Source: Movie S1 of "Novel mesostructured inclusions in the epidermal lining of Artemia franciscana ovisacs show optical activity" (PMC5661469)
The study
The authors examine the lining of the ovisac (uterus), the organ in which eggs are fertilised and develop, in laboratory-reared adult females. They use stereomicroscopy, confocal and polarised light microscopy and electron microscopy, and ask what the lining is made of and how it interacts with light.

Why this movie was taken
It is one of several live recordings used to compare the ovisac surface at different reproductive stages. It shows a female at the stage of initial vitellogenesis (yolk formation) of oocytes in the oviducts; the authors state that the ovisac does not yet contain eggs. It was filmed with a Nikon J1 camera on a Nikon SMZ25 stereomicroscope, using incident-oblique or transmitted light (which one is not stated for this movie). No stain or fluorescent marker is described, so colours are not reporter signals. Single view, with no labels, clock or scale bar; the frame interval and real duration are not given.

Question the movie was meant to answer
What does the surface of the ovisac look like at this reproductive stage, and how, if at all, does it reflect light?

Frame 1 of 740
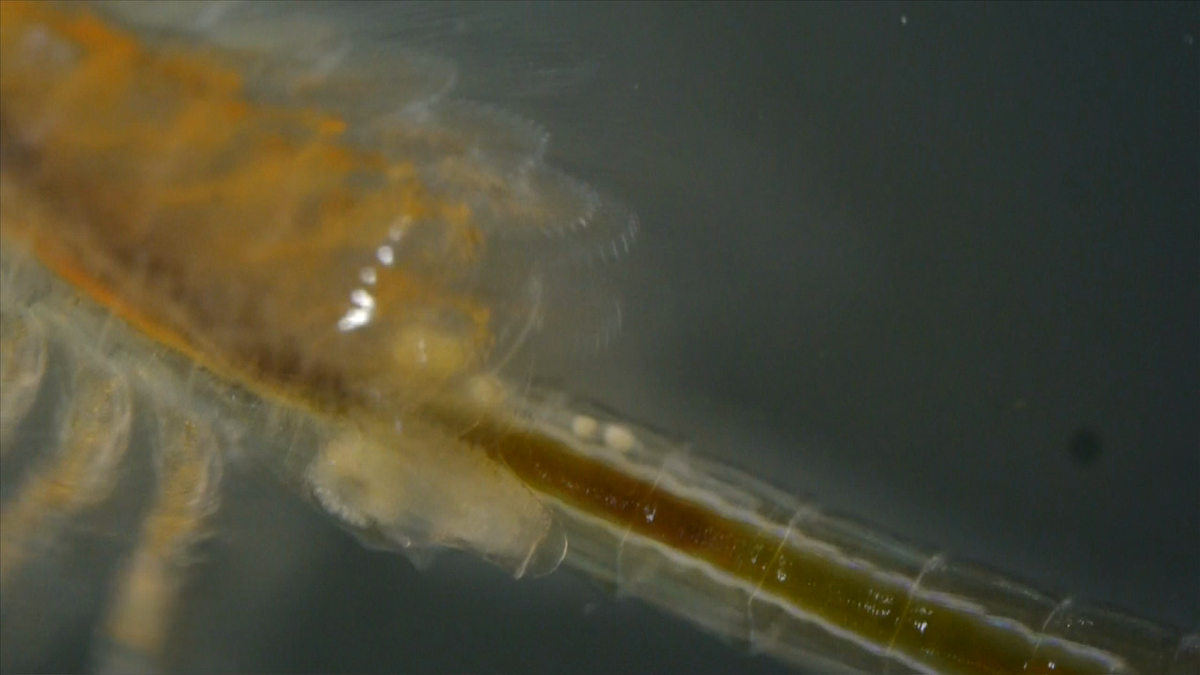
This is an adult female *Artemia* at the junction of limb-bearing thorax and slender abdomen, where the genital segments carry the ovisac. In this species, paired ovaries flanking the gut supply oocytes to the oviducts, where they take up yolk before passing into the ovisac; there they are fertilised and develop into swimming larvae or, after shell glands coat them, into dormant cysts. The ovisac is a muscular pouch lined by epithelium and covered by thin cuticle, so light can reach and return from cells beneath. The movie asks whether that surface reflects light before eggs fill the pouch.

The female appears to be feeding, since a dark, food-filled gut runs through her transparent abdomen. The pale, translucent bulge just behind the thoracic limbs is probably the ovisac, and it shows no packed round eggs, in keeping with the stated early yolk-forming stage. Its granular margin could be lining cells or gland tissue. Individual oocytes cannot be identified confidently; the two pale bodies beside the gut might be ovarian or storage tissue. Orange thoracic tissue probably contains dietary carotenoids. The row of bright spots there could be cuticular glare or a tissue reflection; watching them as she moves may help separate these.

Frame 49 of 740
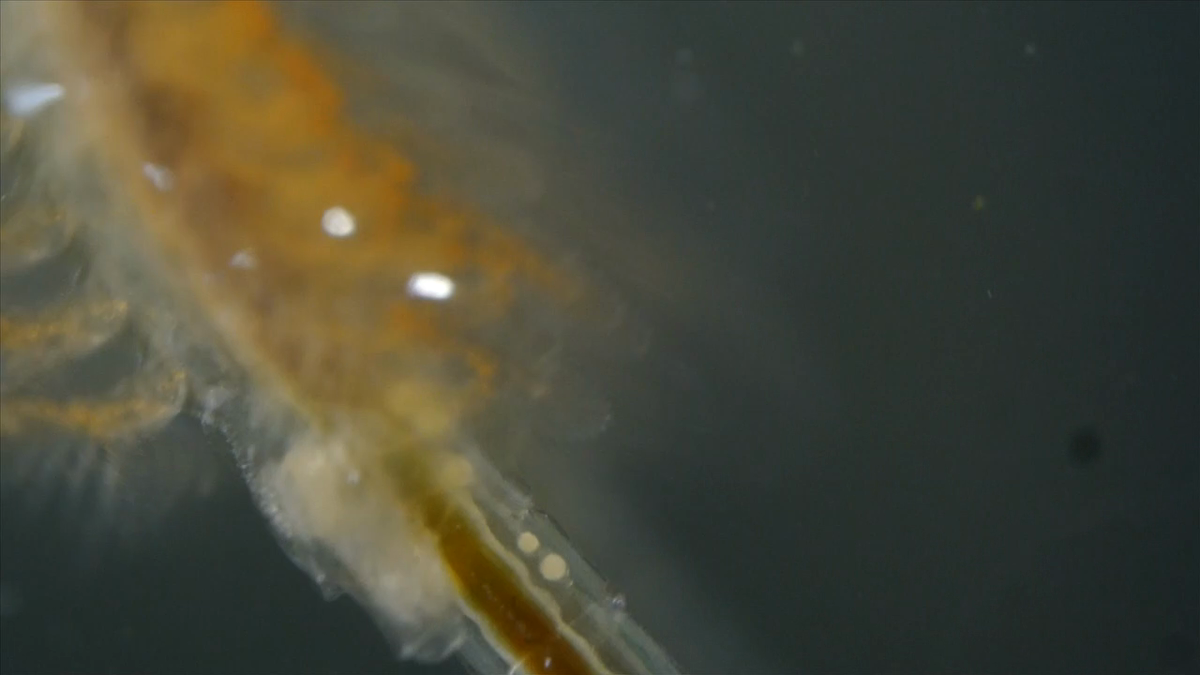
The female swims with her thoracic limbs, beating them through about five full cycles at a steady pace. In each one the limbs near the ovisac reach forward with their setae spread, sweep back toward the pouch, gather with their tips trailing, then recover and reach forward again. In *Artemia*, such beats also draw in food and ventilate the flattened limbs. Thorax and abdomen turn together over the interval, so she changes heading more than she bends, although her abdomen rocks through roughly ten degrees with each beat, probably as recoil.

The beats and the turn help explain the thoracic bright spots: they change in number and position and fade between poses, so they are more likely glare from wet limb cuticle than a fixed tissue reflector. The ovisac instead returns a pale, diffuse glow in every pose, probably scattered by lining and gland tissue, and still shows no egg mass.

The two pale bodies beside the gut travel with the abdomen and now look smooth and round. Early yolk-forming oocytes in the ovary or oviduct are a good candidate, though storage cells remain possible.

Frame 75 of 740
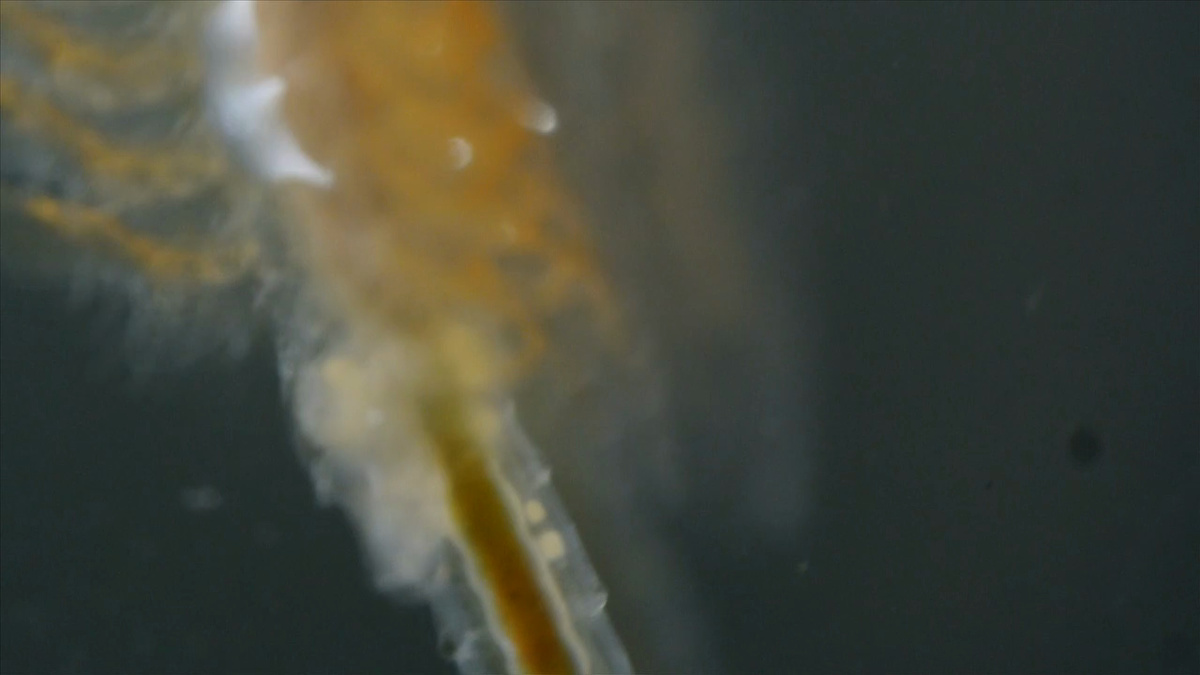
The female keeps swimming, with her thoracic limbs completing about three beats: the limbs beside the ovisac alternately reach out from the body and sweep back alongside the pouch. Her trunk rocks with the strokes while gradually turning, probably because the limbs' thrust is unevenly balanced.

The turn shows the ovisac from a new angle. A yellowish, rounded patch emerges within its pale front lobe, and a similar one lies across the gut. Yolk-forming oocytes in the paired oviducts could explain both, although gland tissue remains possible and their cell borders are unresolved. The two abdominal bodies keep their places beside the gut, showing no sign of transport.

The ovisac wall stays diffusely pale through the turn, whereas the thorax flares and fades with pose. This favours scattering by the pouch over a strong mirror-like reflection, though defocus could hide fine reflective spots.

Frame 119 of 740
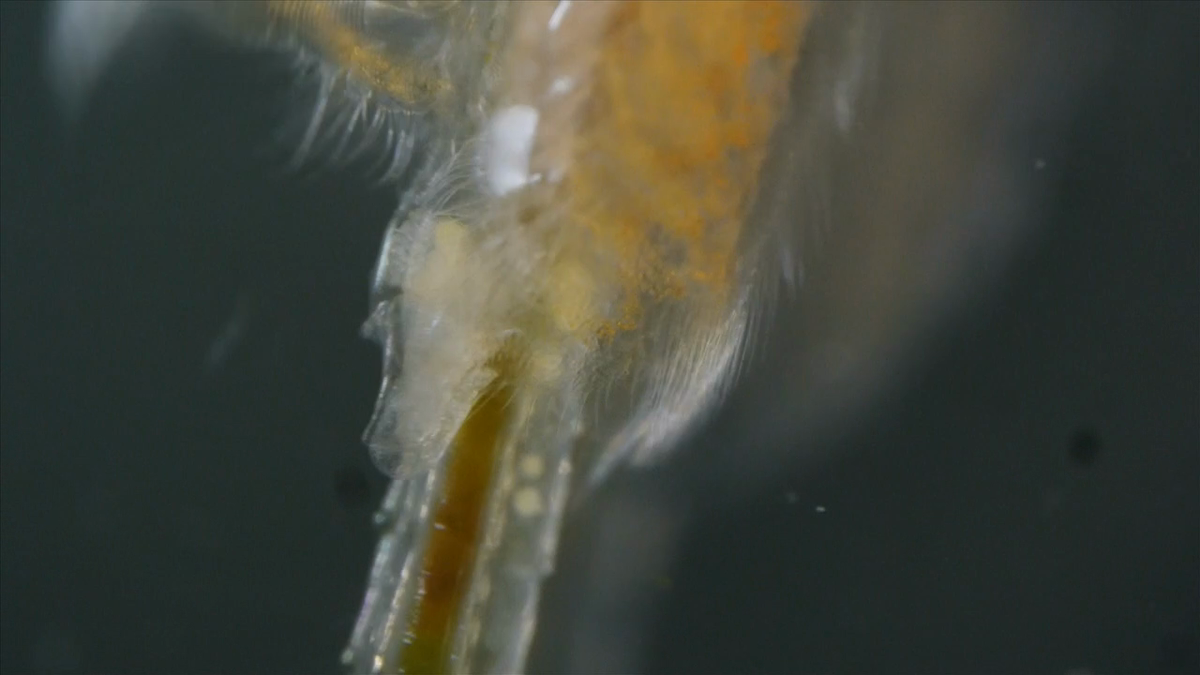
The female completes about five limb beats while her trunk swings, carrying the abdomen across to the opposite slant. In each beat the limbs beside the ovisac fold back toward it, then reach outward and forward again, and the abdomen rocks at the same pace on top of the slower turn. In the latest pose, the far-side limbs sweep their setae close to the pouch.

The swing brings the ovisac into sharper focus and separates its layers. Its outer edge is a thin, clear, toothed skin, most likely cuticle, over paler tissue. The roughness I first attributed to lining or gland cells is therefore at least partly cuticular. Narrow glints follow this skin, while the tissue beneath stays matte, weakening my concern that defocus was hiding strong reflectors.

The yellowish patches on either side of the gut persist in this view, as expected of yolk-forming oocytes in paired oviducts, although glands remain possible. The two abdominal bodies stay beside the gut, and no eggs appear in the pouch.

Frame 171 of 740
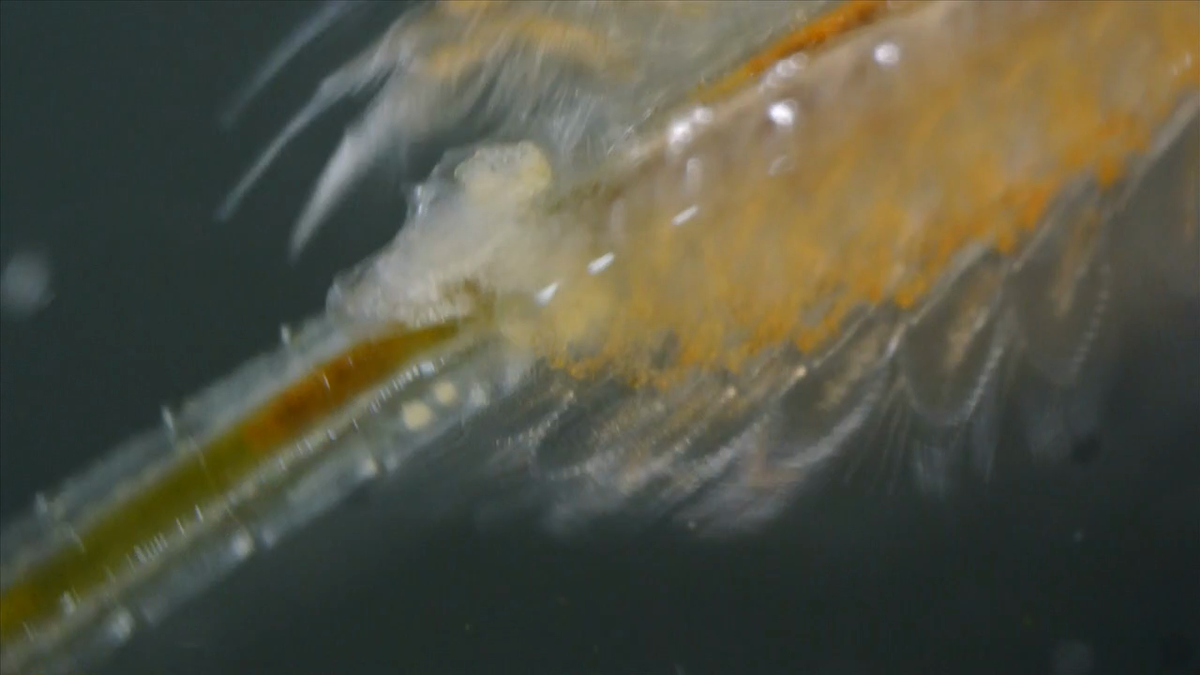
The female pivots and rolls while still swimming, so limbs and ovisac come into a more side-on view. Along one flank the thoracic limbs now appear as overlapping flat lobes at graded angles, some still spread and those nearest the pouch swept back. That staggering fits the metachronal wave known in *Artemia*, in which neighbouring limbs beat slightly out of phase to sustain thrust and feeding currents.

The ovisac now stands out as a blunt hump, its yellowish front patch a rounded, finely granular mass beneath clear cuticle. This supports a discrete internal body, either yolk-forming oocytes in an oviduct or shell gland. The hump's altered outline probably comes from the roll, although contraction of the pouch muscles cannot be excluded.

As she rolls, the broad thoracic glare breaks into small spots roughly repeated along the segments, as expected from curved cuticle. The pouch tissue stays matte, with brief glints only at its skin, and still shows no egg mass.

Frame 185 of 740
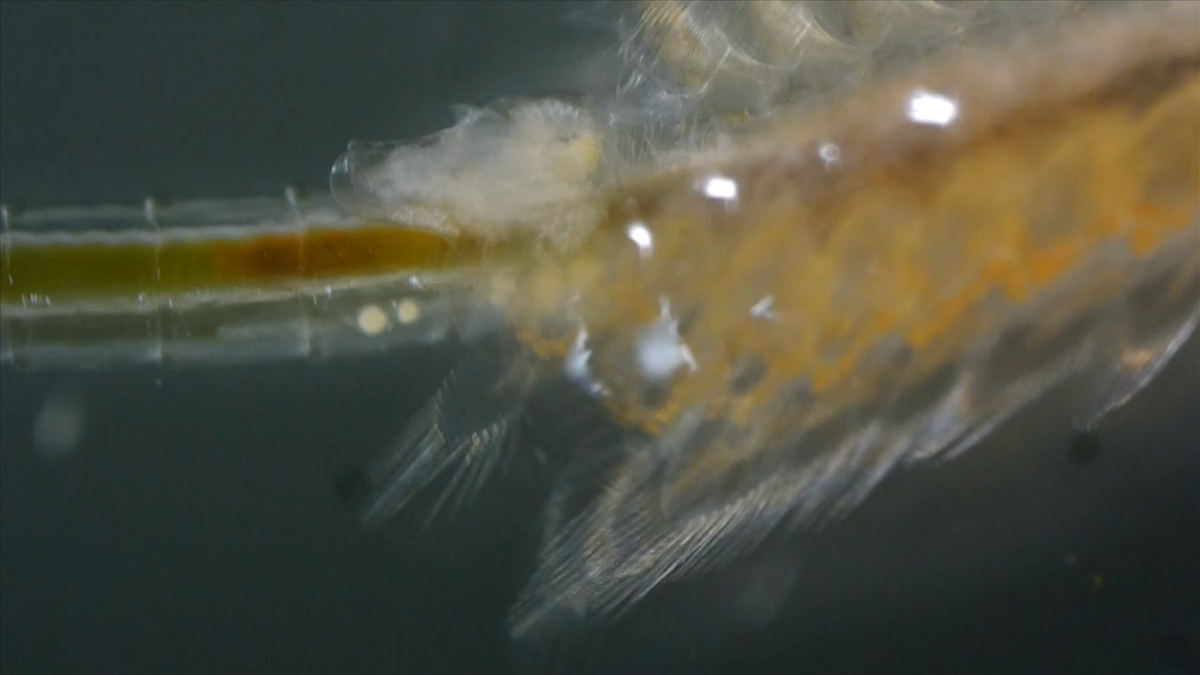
The female completes roughly one to two limb beats, the setae folding back and then fanning open beside the abdomen, while her trunk keeps turning. The abdomen swings farther than the thorax, leaving a slight bend at the genital segments toward the ovisac side. So she probably flexes her abdominal muscles to steer, which I had underrated, though some of the angle may come from roll.

The ovisac's rear end is now a clear, rounded cuticular cap with a gap beneath it before the pale tissue begins. This probably lies near the genital opening. The cap is less distinct in some poses, so roll explains it as well as muscular pulsing. The pouch tissue remains matte and shows no eggs.

Across the gut, the yellow patch now resolves into several rounded bodies, strengthening the case for oviduct oocytes over one gland mass. The two abdominal bodies and the brown-to-green boundary in the gut contents stay in place, giving no sign of transport. Thoracic glints recur segment by segment but shift with pose, as curved cuticle would produce.

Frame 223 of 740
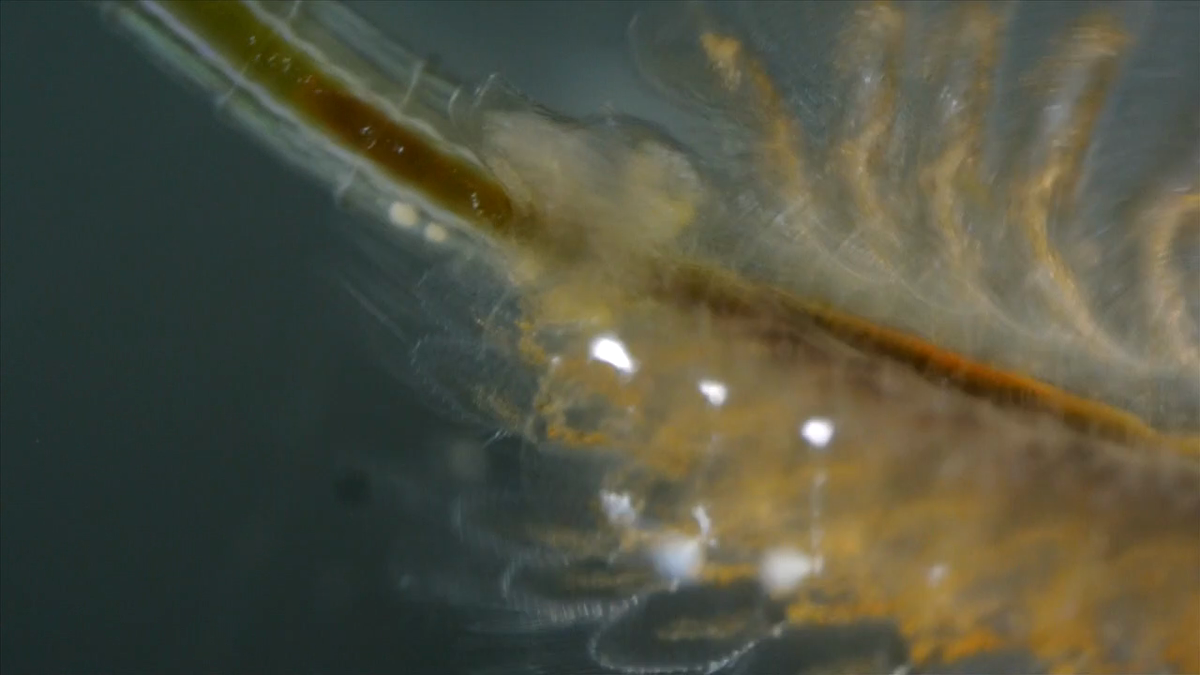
The female bends her abdomen toward the ovisac side as her whole trunk turns. Trunk and abdomen first come almost into line, then the abdomen and its gut curve; roll alone would not easily do this, so it supports the muscular flexion I suspected earlier. She keeps beating her limbs through about four cycles, alternately sweeping the setae back and opening the lobes.

Her roll also exposes a brown-orange tract that continues the abdominal gut's line past the ovisac into the thorax, most likely the thoracic gut. The limbs beyond it carry orange strands in their cores, so much of the thoracic orange I noted probably belongs to limb tissue, perhaps carotenoid-rich storage cells.

The ovisac stays pale and matte, with its yellowish rounded front body in place and no egg mass. Its softer outline fits tilt and defocus, so I see no clear contraction. The thoracic highlights keep changing shape with pose, and the gut's colour boundary and two abdominal bodies hold position.

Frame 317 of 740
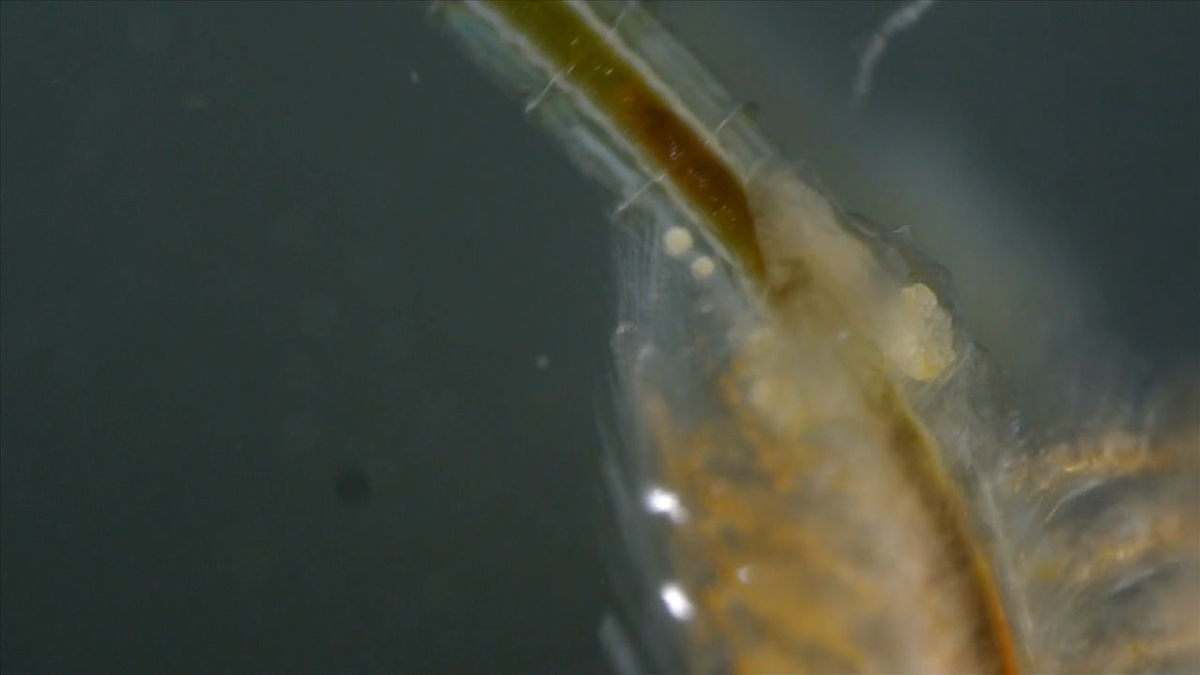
The female reverses the bend at her genital segments while her limbs keep beating. Her thorax swings farther than her abdomen: the body starts curved toward the ovisac side, passes through nearly straight, and ends curved away from it. Bending in both directions supports active trunk flexion during steering, although roll contributes.

The roll brings the ovisac's yellowish front body to the pouch edge in sharp focus, where it resolves into a lobed, granular cluster beneath clear cuticle. Shell glands in *Artemia* form such grape-like clusters, so I had leaned too far toward oviduct oocytes; both remain possible. The pouch shows no egg mass and stays matte, while the thoracic glints break up and move with pose.

Midway, fine setae cross the dark thoracic tract, probably limb setae bordering the food groove, so some of its darkness may be the groove or its contents rather than gut alone.

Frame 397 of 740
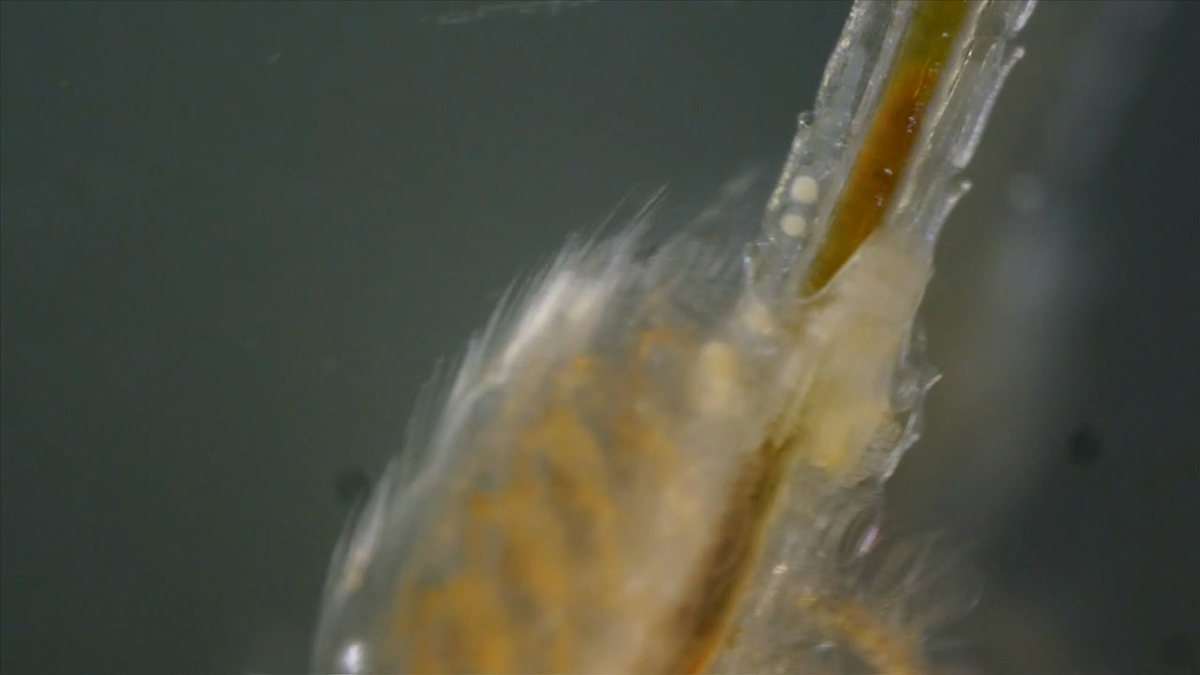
The female straightens while making a broad turn. Her abdomen and thorax begin bent away from the ovisac side, then swing across together and end almost in line, probably because the trunk muscles relax as swimming thrust carries the turn through.

The limbs across the gut from the ovisac keep beating, through roughly eight or nine cycles, their setae bundling against the body, then fanning out. Midway, neighbouring limbs hold their fans at staggered stages, further support for a metachronal wave.

As she rolls, the lobed, granular cluster in the pouch broadens, then blurs into a soft yellowish patch, while its cuticle stays jagged. Her turn carries most of the pouch out of view midway, so its state is unseen there. The pouch looks slimmer when it returns, but this new viewing angle explains it as readily as contraction. The tissue remains matte without an egg mass whenever it shows.

Rounded pale bodies reappear across the gut, lying roughly in line with the two sharp abdominal ones. They could all be oocytes along one ovary and oviduct, though the tissue link is unseen. The thoracic glare flares, vanishes and faintly returns, as turning cuticle would.

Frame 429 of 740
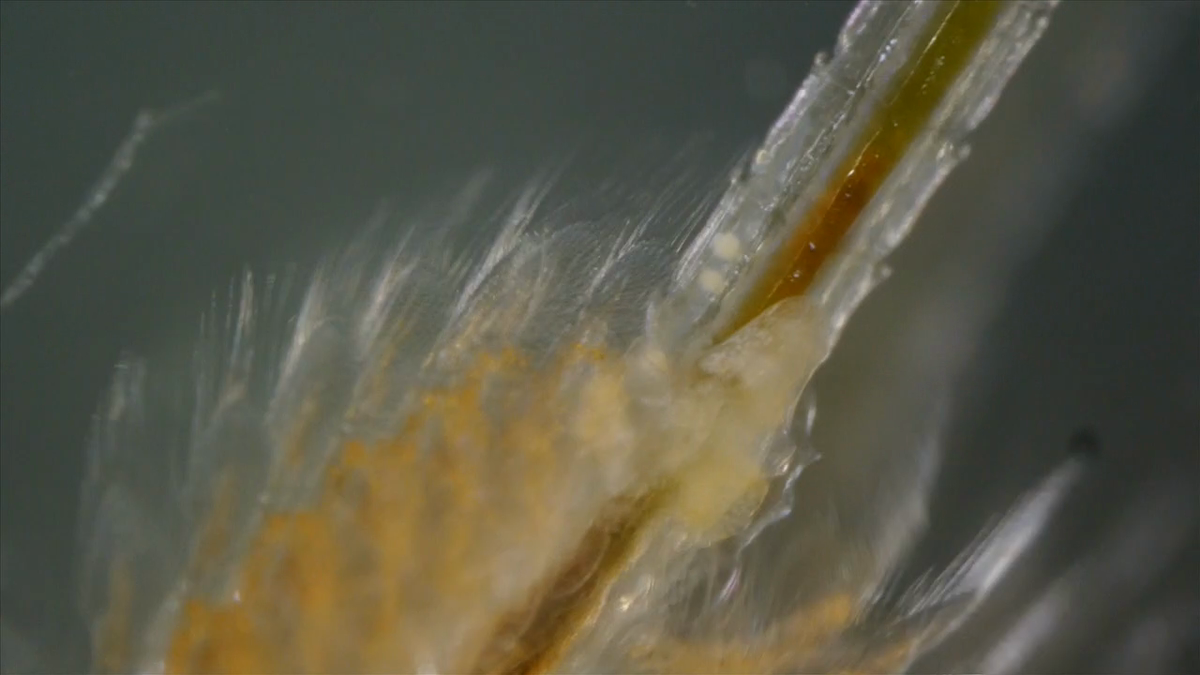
The female completes between three and four limb beats: the setae beside the abdomen open, bundle into a long swept-back sheaf, then fan out again. Limbs on the ovisac side reach out and withdraw at broadly the same times, so left and right partners appear to beat nearly together, with the stagger running mainly along the body. Her thorax swings farther than her abdomen, leaving a slight bend at the genital segments, as expected of continued steering.

Limbs now flank both sides, and pale genital tissue crosses the gut, hiding a stretch between its thoracic and abdominal parts. This probably shows the pouch and oviduct region from a more midline view. The yellowish cluster ends rounded beneath toothed cuticle; gland or oocytes remain possible, and no egg mass appears.

The pouch tissue stays matte. However, a small tinted glint recurs near its front, close to the limb bases, so not every highlight simply wanders. Thin cuticle could produce it by interference, though lens fringing is possible.

